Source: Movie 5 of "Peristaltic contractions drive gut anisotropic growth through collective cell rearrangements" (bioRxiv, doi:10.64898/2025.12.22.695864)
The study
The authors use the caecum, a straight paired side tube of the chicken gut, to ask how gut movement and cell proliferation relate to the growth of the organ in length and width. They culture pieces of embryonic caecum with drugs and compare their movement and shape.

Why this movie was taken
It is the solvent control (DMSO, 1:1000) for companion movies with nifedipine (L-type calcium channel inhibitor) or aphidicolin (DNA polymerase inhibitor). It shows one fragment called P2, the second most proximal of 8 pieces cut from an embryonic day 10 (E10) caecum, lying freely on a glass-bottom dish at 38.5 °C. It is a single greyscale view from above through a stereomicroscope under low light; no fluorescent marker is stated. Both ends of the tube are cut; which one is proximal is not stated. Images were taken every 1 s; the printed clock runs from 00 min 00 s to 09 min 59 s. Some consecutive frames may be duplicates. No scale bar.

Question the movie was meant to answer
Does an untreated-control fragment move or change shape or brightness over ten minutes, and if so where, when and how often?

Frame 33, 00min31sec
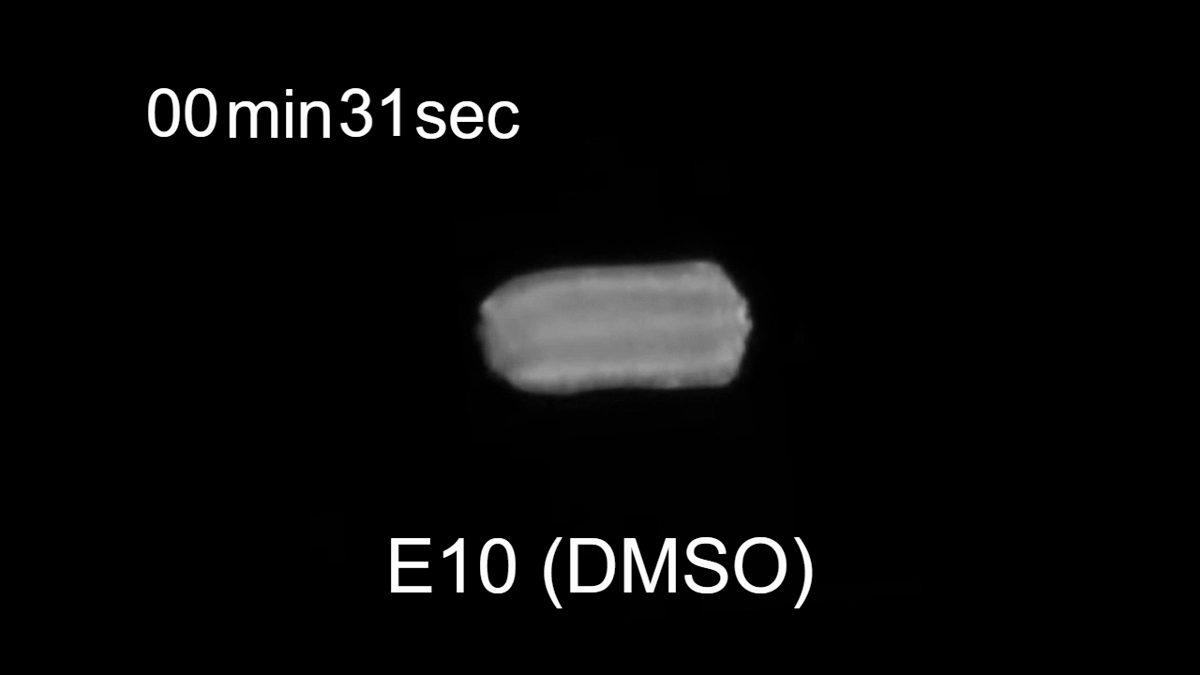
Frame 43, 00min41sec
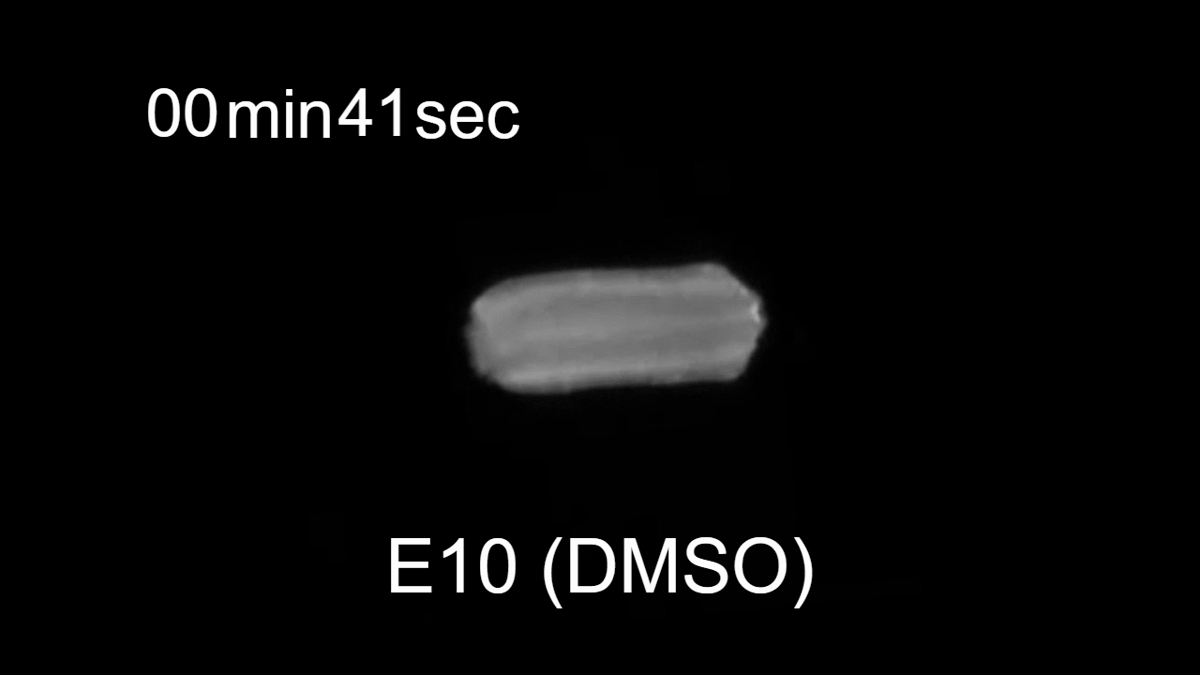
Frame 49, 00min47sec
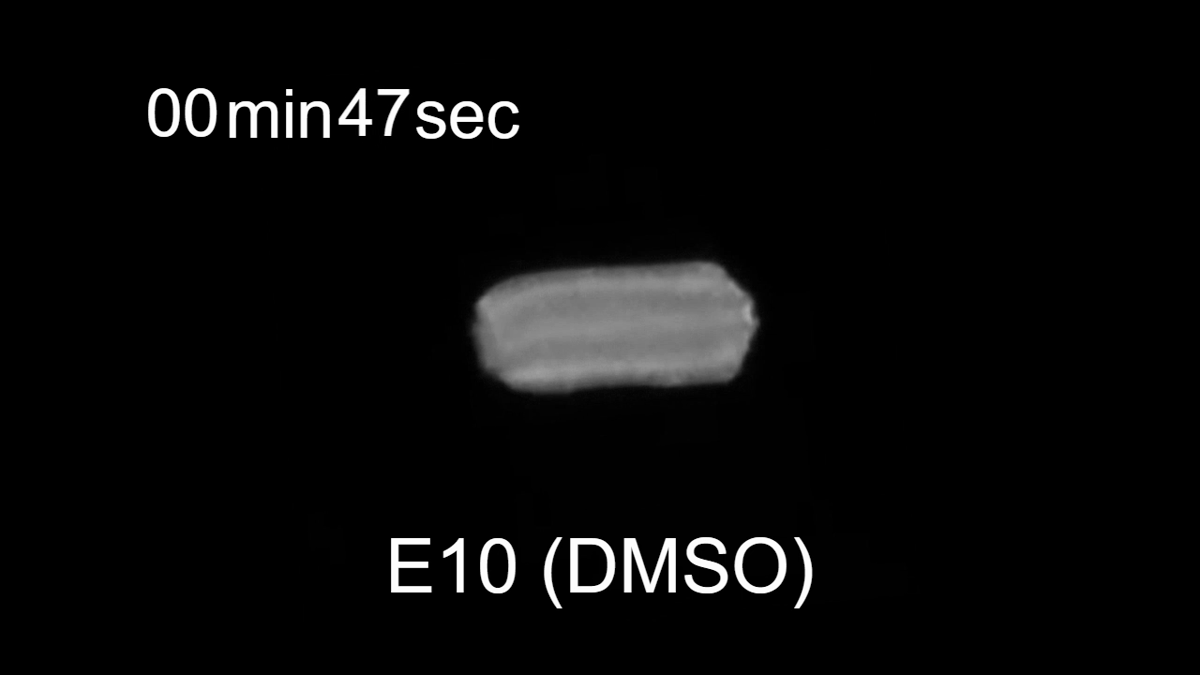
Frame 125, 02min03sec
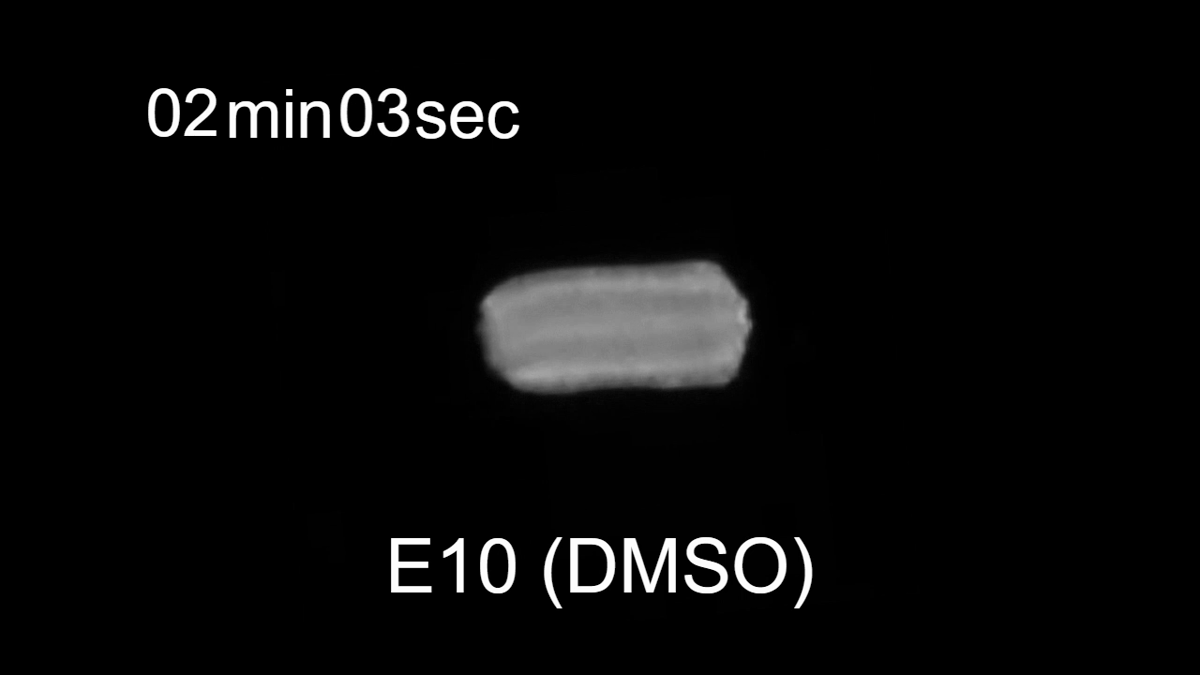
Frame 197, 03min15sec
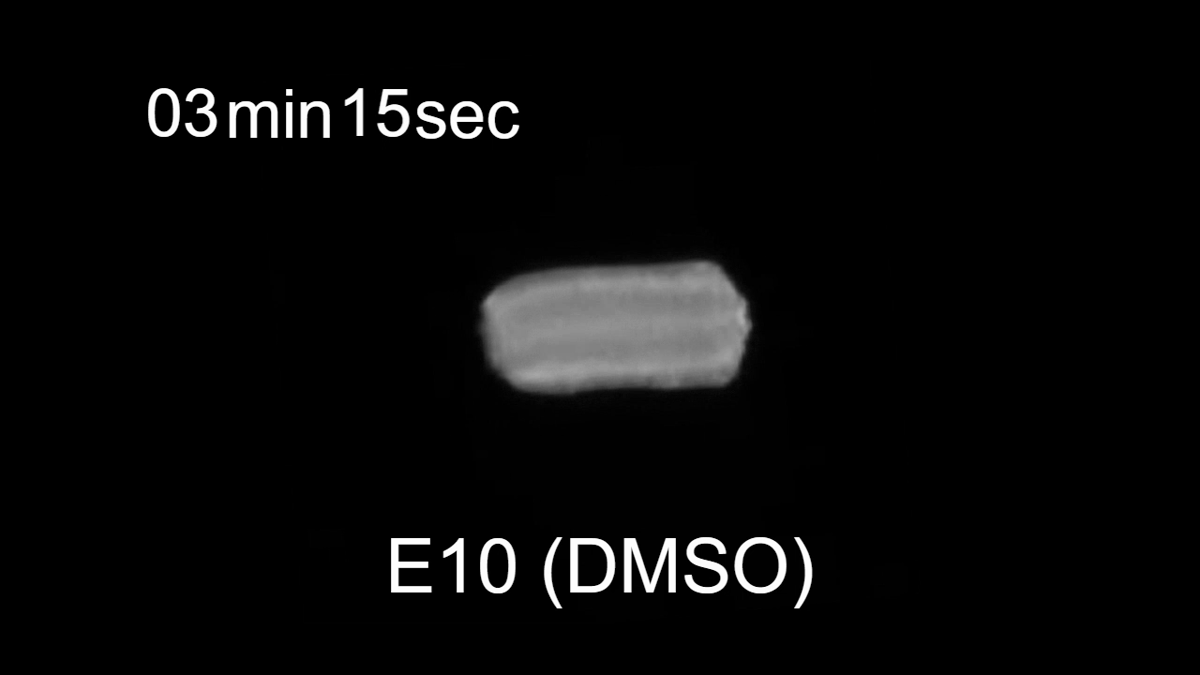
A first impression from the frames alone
The irregular timing may be a long-short pattern tied to which end fired last. The notes call initiation irregular. Sorted by starting end, the intervals separate. After waves that start at the rounder end (1, 3, 5) the wait is about 165, 115 and at least 140 s. After waves that start at the ragged tip (2, 4) it is about 85 and 60 s. Each short wait is about half the long wait before it (85/165 and 60/115). This would fit a slow ragged-end focus whose wave is followed by a delayed response from the rounder end, or two unequal coupled pacemaking sites. The order and times come from the movie; the mechanism is a guess. With five waits, one censored, the two shortest would both follow ragged-end waves by chance about 1 time in 10.

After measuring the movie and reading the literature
Gut piece waits less after rarer-end waves
In three of three embryonic chick caecum pieces seen to start contraction waves at both cut ends, the pauses after the rarer starting end (5 pauses) were shorter than all other completed pauses, but the events are few, one piece may have been affected by light, and the cause is untested.

The tests that would settle the cause (calcium maps, cutting the piece, hour-long control records, stimulating one end) cannot be run on these files. What follows is a confirmed timing pattern with an untested mechanism.

A freely lying piece of E10 chick caecum makes five contraction waves in ten minutes. Each crosses it in about 7-10 s, and the starting end alternates: left, right, left, right, left. Waits after left-end waves are 166.5, 114.7 and at least 141.5 s; after right-end waves 86.5 and 59.8 s. The first reader's observation is correct. Alone it is weak: one chance in ten, or one in five if either end could be the short one.

Nifedipine abolishes waves. The aphidicolin piece fires R, R, L, R, R, and its shortest wait, 69.5 s, follows its only left wave, against 107, 152 and 240 s. Of four DMSO pieces in Movie 10, one uses both ends: waits after its rarer end are 15 and 22 s, against 25-52 s otherwise. So in three of three two-ended pieces, all five waits after the rarer end are the shortest in that piece. The two later pieces give 1/84, but I chose the 'rarer end' form after looking, and in Movie 5 that end is rarer by one wave.

Much counts against a strong claim. Three of eight waves in the Movie 10 piece start at the blue-light label, one being a rarer-end wave; without that piece the replication is one wave at 1/4. Pieces firing from one end only also show paired short and long waits, so the pattern does not require two ends, and bursting may explain the short waits. That all five rarer-end waves were followed by the other end is also expected fairly often by chance.

My preferred reading is two competing irregular clocks, with the rarer end's wave only partly resetting the other. Simulated full reset separates the waits in 12-14% of records; no reset in 44-94% when clocks are moderately regular, but only 13-16% when they are very irregular. Pure no-reset is not supported either: bottom-to-bottom gaps containing a top wave are 61 and 63 s, against 25-52 s without. I put real dependence at 0.40 and partial reset at 0.28.

The source paper reports frequency and growth, not starting end. Its Figure 1i trace labelled Movie 5 does not match the movie's wave times. The nearest work, from the same group, found that tapping P2 delays its rhythm by 30.75 of 40 s. What remains new is only the sorting of spontaneous waits by starting end, in three pieces.

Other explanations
1) Chance ordering of irregular firing with full reset (about 0.32): Movie 5 alone is only 1/10 to 1/5; records are short. Against: same order in 3 of 3 two-ended pieces.
2) Intrinsic doublets or bursts, with end switching incidental (about 0.28): Movie 10 pieces 2 and 3 start all detected waves (12 and 10) from one end yet waits alternate short and long (piece 2: 10,26,14,39,61,13,30,16,71,16,31 s, the 71 s probably hiding a weak undetected wave near 238 s; piece 3: 68,73,13,55,12,27,47,12,18 s). So a long-short pattern does NOT need two ends. It does not predict that the first of each pair comes from the rarer end (5 of 5), but 5 is few.
3) The first reader's 'delayed response' launched by the ragged-end wave (about 0.08): delays of 60-87 s are long beside a 7-10 s crossing; no local activity was seen between waves, though brightness cannot exclude subthreshold activity.
4) Later reset of the far end by travel time: at most about 10 s and it favours the same end firing again; cannot give differences of 28-107 s.
5) Light or heat triggering: possible for Movie 10 piece 1 only; no blue light is stated for Movie 5 or 7.
6) Imaging artefact, drift or splice in Movie 5: below 0.02; shape and brightness agree.

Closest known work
Nearest: PMC11903454 (Kawamura 2025, opened): same laboratory and tissue. Every caecal piece has a latent rhythm; tapping E12 P2 40 s after a spontaneous contraction delays the next by 30.75 +/- 4.40 s, so reset is substantial but about 9 s short of complete; fast clocks reset slow ones. Same: competing clocks and resetting in P2. Differs: E12 and an artificial tap; in the passages read, no scoring of starting end and no spontaneous waits sorted by end. Left as new: only the sorting of spontaneous waits by previous starting end, in 3 pieces.
PMC9465477 (Chevalier 2022, opened): chance nucleation plus a refractory period; states that the likeliest next site is the one that fired first. The 5 of 5 switches after rarer-end waves run the other way, though Movie 7 and piece 1 also contain same-end repeats (2 and 3). It models long guts, not cut pieces.
PMC8874353 (Shikaya 2022, opened): maps wave origins and a bidirectional-to-unidirectional switch in caecal waves from E8 to E12; no wait-by-end analysis in passages read.
PMC5319669 (Chevalier 2017): seen in search only, not opened.

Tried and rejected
Ragged versus rounded end as cause: not testable, end shape is not comparable in other pieces. Fixed two-to-one ratio: 0.52, 0.52, 0.46, 0.33, 0.53, near half but variable. Strict alternation as a rule: rejected; Movie 7 is R,R,L,R,R, piece 1 is B,B,B,T,B,T,B,B, and 3 Movie 10 pieces are one-ended. Long-short timing requiring two ends: rejected by Movie 10 pieces 2 and 3. Pure no-reset clock: not supported by piece 1 gaps. Movie 8: mostly slow right-to-left waves in 3 min plus one brief left-end event; too short. Movie 6, nifedipine: no travelling wave, only early brightness settling and a small shift near 375 s, so the same measurement finds nothing where it should. Movie 3: waves visible in both directions, not scored for waits. Figure 1i not usable as a check.

